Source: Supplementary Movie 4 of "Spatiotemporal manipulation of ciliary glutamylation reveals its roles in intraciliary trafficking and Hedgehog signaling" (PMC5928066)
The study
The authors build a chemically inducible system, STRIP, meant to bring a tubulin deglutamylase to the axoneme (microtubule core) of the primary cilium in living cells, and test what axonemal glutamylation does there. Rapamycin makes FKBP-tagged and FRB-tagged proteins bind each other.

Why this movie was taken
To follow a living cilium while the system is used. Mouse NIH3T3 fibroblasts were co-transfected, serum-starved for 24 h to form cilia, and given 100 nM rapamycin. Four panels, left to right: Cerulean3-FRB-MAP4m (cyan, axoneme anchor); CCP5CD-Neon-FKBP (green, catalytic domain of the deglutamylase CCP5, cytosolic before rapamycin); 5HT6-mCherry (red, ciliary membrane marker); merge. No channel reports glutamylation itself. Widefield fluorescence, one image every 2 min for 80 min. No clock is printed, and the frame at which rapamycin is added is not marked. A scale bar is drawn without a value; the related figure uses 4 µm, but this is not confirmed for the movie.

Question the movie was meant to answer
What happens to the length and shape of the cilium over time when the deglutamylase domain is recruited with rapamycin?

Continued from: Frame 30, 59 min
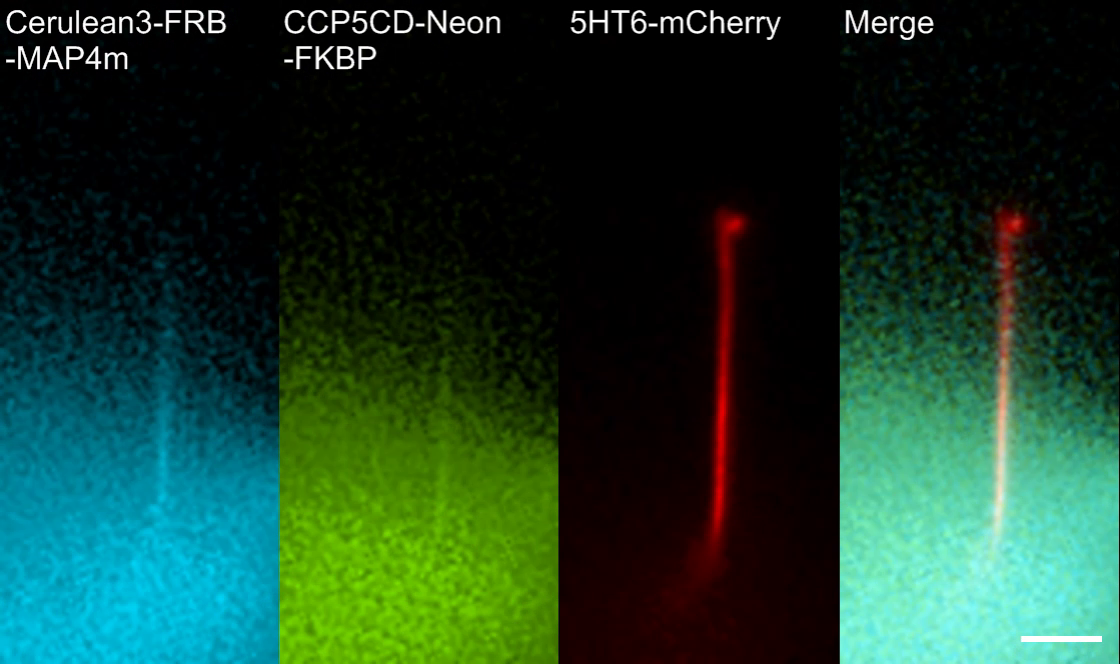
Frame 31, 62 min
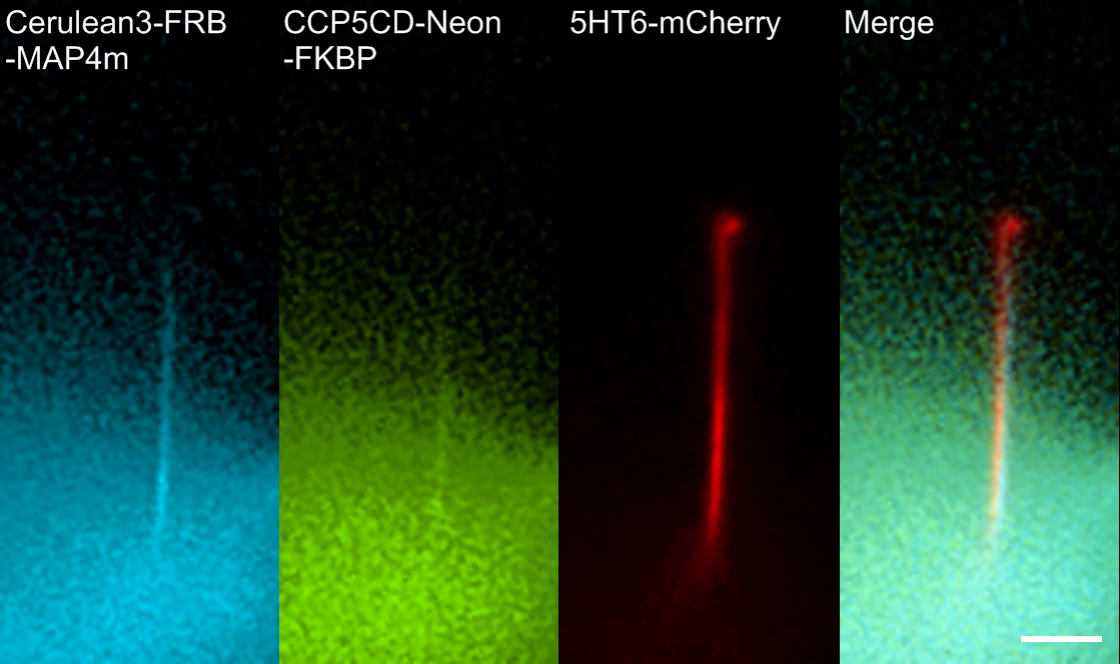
The cilium keeps its altered tip, about 54 minutes after the rapamycin caption. The 5HT6-labelled knob is still attached to the same side of the tip at 62 min, its third consecutive frame, and it persists while MAP4m goes from blurred to sharp. A focus artefact is therefore less likely, and a lasting membrane bulge or folded end more likely. No fragment has separated, and the cilium has not measurably shortened further, so any slow loss of distal microtubules is not visible at this step.

MAP4m is again a crisp line, confirming that the anchor had not left at 59 min. It can be followed well into the distal cilium but fades short of the knob. The knob may hold membrane without axoneme, but MAP4m already faded toward the tip before rapamycin, so this is only a guess. CCP5CD-Neon-FKBP remains as a faint line along the proximal axoneme, so some enzyme is probably still held there.

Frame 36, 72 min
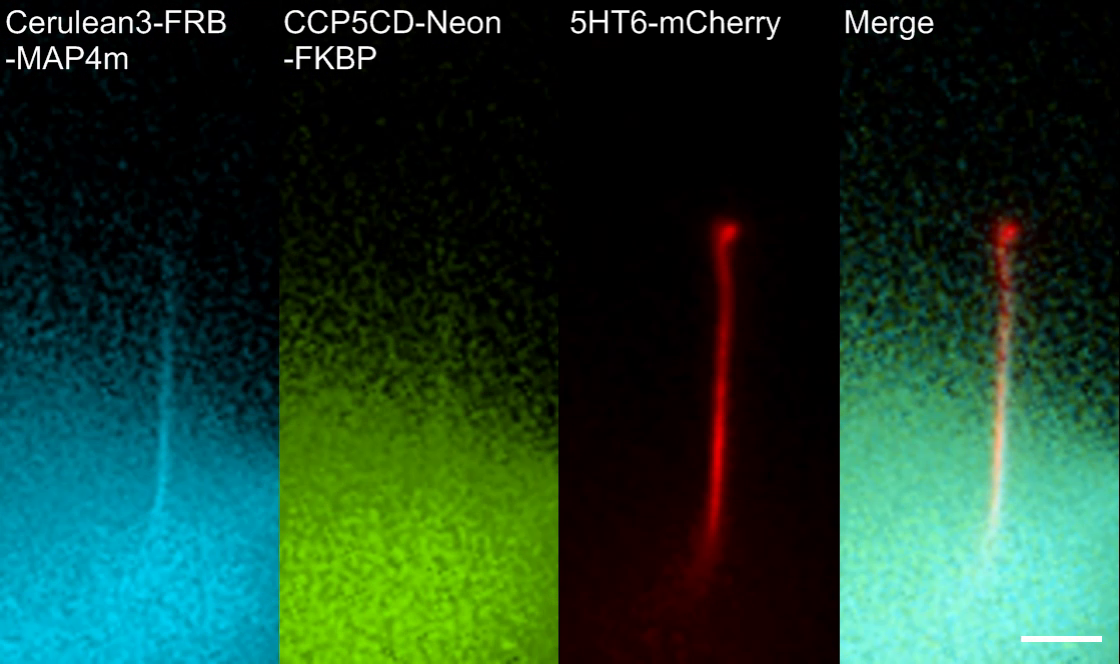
The ciliary tip stays remodelled and may be creeping toward the cell, about 64 minutes after the rapamycin caption. The 5HT6-labelled knob has now lasted 15 minutes without detaching, so a stable bulge or folded end fits better than a vesicle about to be released. The tip sits slightly lower at 72 min than at 62 min while the base holds. This further drop, about 2% of the length, is close to measurement error, but it runs in the same direction as the earlier loss. Slow loss of distal microtubules would explain it. So would bending, because the shaft just below the knob curves more at 64 and 72 min. Such bending could mean a less rigid distal axoneme, though flow or tilt could also produce it.

CCP5CD-Neon-FKBP is clearest and longest at 68 min, so enzyme is still held well after the tip changed. It is nearly lost by 72 min, when MAP4m also dims and overlaps the membrane, so defocus is likelier than release.

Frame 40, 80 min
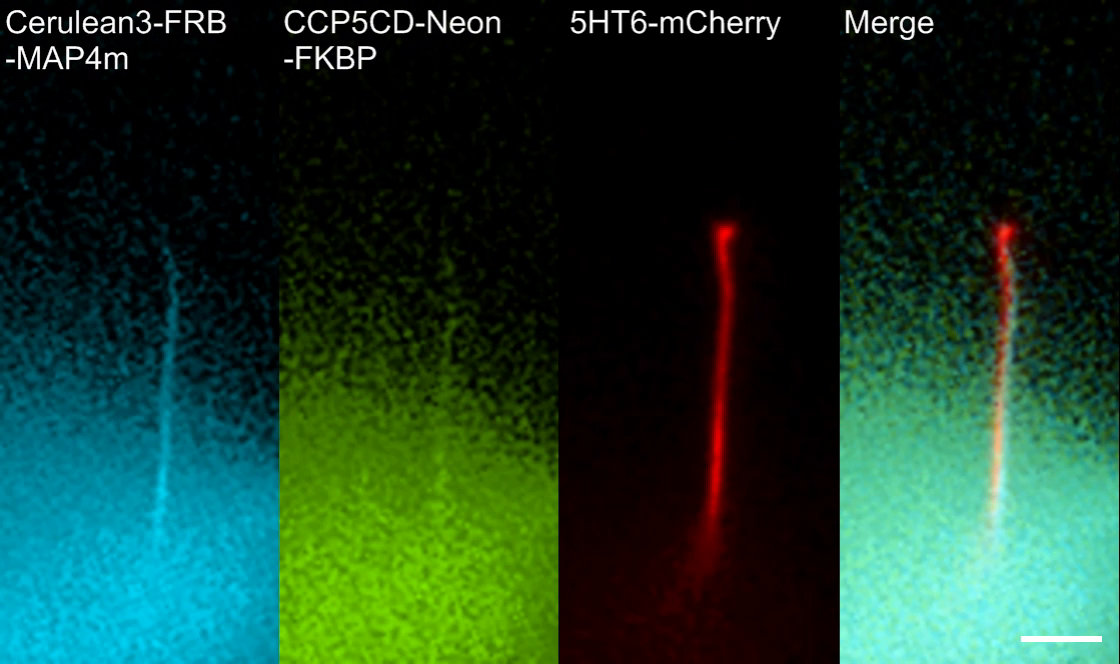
The cilium ends the movie at about its pre-drug length, about 72 minutes after the rapamycin caption. The 5HT6-labelled tip stays at nearly the same height from 72 to 80 min, so the earlier drift toward the cell has not clearly continued. What was lost since the mid-movie maximum, roughly 5 to 10% depending on where the base is drawn, is about what the cilium had gained after the drug, and some of it may be bending.

The distal cilium is still changing shape. The tip knob shifts from one side to sit over the shaft and looks more compact, while the kink beneath it sharpens. At 80 min MAP4m follows that kink almost to the knob, so the axoneme itself is bent there, and extensive loss of distal microtubules is unlikely. Reduced stiffness after deglutamylation could explain the bend, but so could rotation or flow.

CCP5CD-Neon-FKBP returns as a faint line at 78 and 80 min, and at 80 min reaches the distal cilium, where MAP4m is also best seen, supporting continued capture. Recruitment therefore did not cause rapid disassembly here. Without a glutamylation readout or a catalytically dead control, this cilium alone cannot link the tip change to the enzyme.

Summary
A primary cilium is a membrane-covered axoneme whose tubulin normally carries glutamate chains. STRIP uses rapamycin to join FKBP on CCP5's catalytic domain to FRB on the MAP4m anchor. From 0 to 6 min, the enzyme filled the cell body with no detectable ciliary line, while MAP4m marked the axoneme and 5HT6 a continuous membrane. The rapamycin caption appears at 8 min. A faint enzyme line emerged along the proximal axoneme by about 10–12 min and was well established, reaching the distal half, by 14 min. It then came and went without a clear further rise, probably mostly through focus, and was still traceable at 80 min. Most enzyme stayed cytosolic. The cilium's visible length rose about 10% by 33 min, then fell back, with a distinct step at 53 min. The tip bent briefly at 35–37 min. From 57 min it kept a 5HT6-rich knob, and the shaft below curved from about 64 min, ending kinked. No fragment was seen leaving. Whether glutamates were removed is unknown. The caption's 244.66 s conflicts with the 8 min label, so absolute times may be up to twofold too long.

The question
The movie answers this partly. After enzyme recruitment (33 min), this cilium did not collapse, and it ended at about its pre-drug length, within a few percent of the 6 min frame. The late loss was measured from a mid-movie high, so it is not evidence of net shortening. Neither the rise nor the fall has a known cause; growth, tilt, uncurling or a folded tip could contribute. Shape changed more clearly, with a knob at 59 min and a kink at 80 min. One cilium, without a glutamylation readout or inactive enzyme, cannot establish the cause.

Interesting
First, 5HT6 membrane, dim at the tip initially, gathers into a lasting bright knob, yet the signal summed along the cilium does not fall. A folded or compacted end, a bulge or stalled receptor traffic would fit better than shedding. I am confident of the knob, not its cause. In other NIH3T3 cilia carrying 5HT6, recruiting an active PIP2-making kinase caused swellings and tip vesicles far more often than a dead one (PMC8789910), so an inactive-CCP5 control matters here. Three-dimensional imaging with a general membrane dye and an IFT marker would help.

Second, MAP4m follows the distal kink at 80 min, so the axoneme itself probably bends. Lower stiffness is possible, but flow or rotation could do the same; confidence in a mechanical change is low. Measuring bending under calibrated flow with active and dead enzyme would test it.

Third, the enzyme line stays weak although MAP4m is clear, and it rises little after the first minutes. MAP4m is also abundant in the cell body, so unbound anchor there may capture much of the enzyme before it passes the ciliary gate. This is a guess; lowering anchor expression, or photobleaching ciliary enzyme and following recovery, would test it.

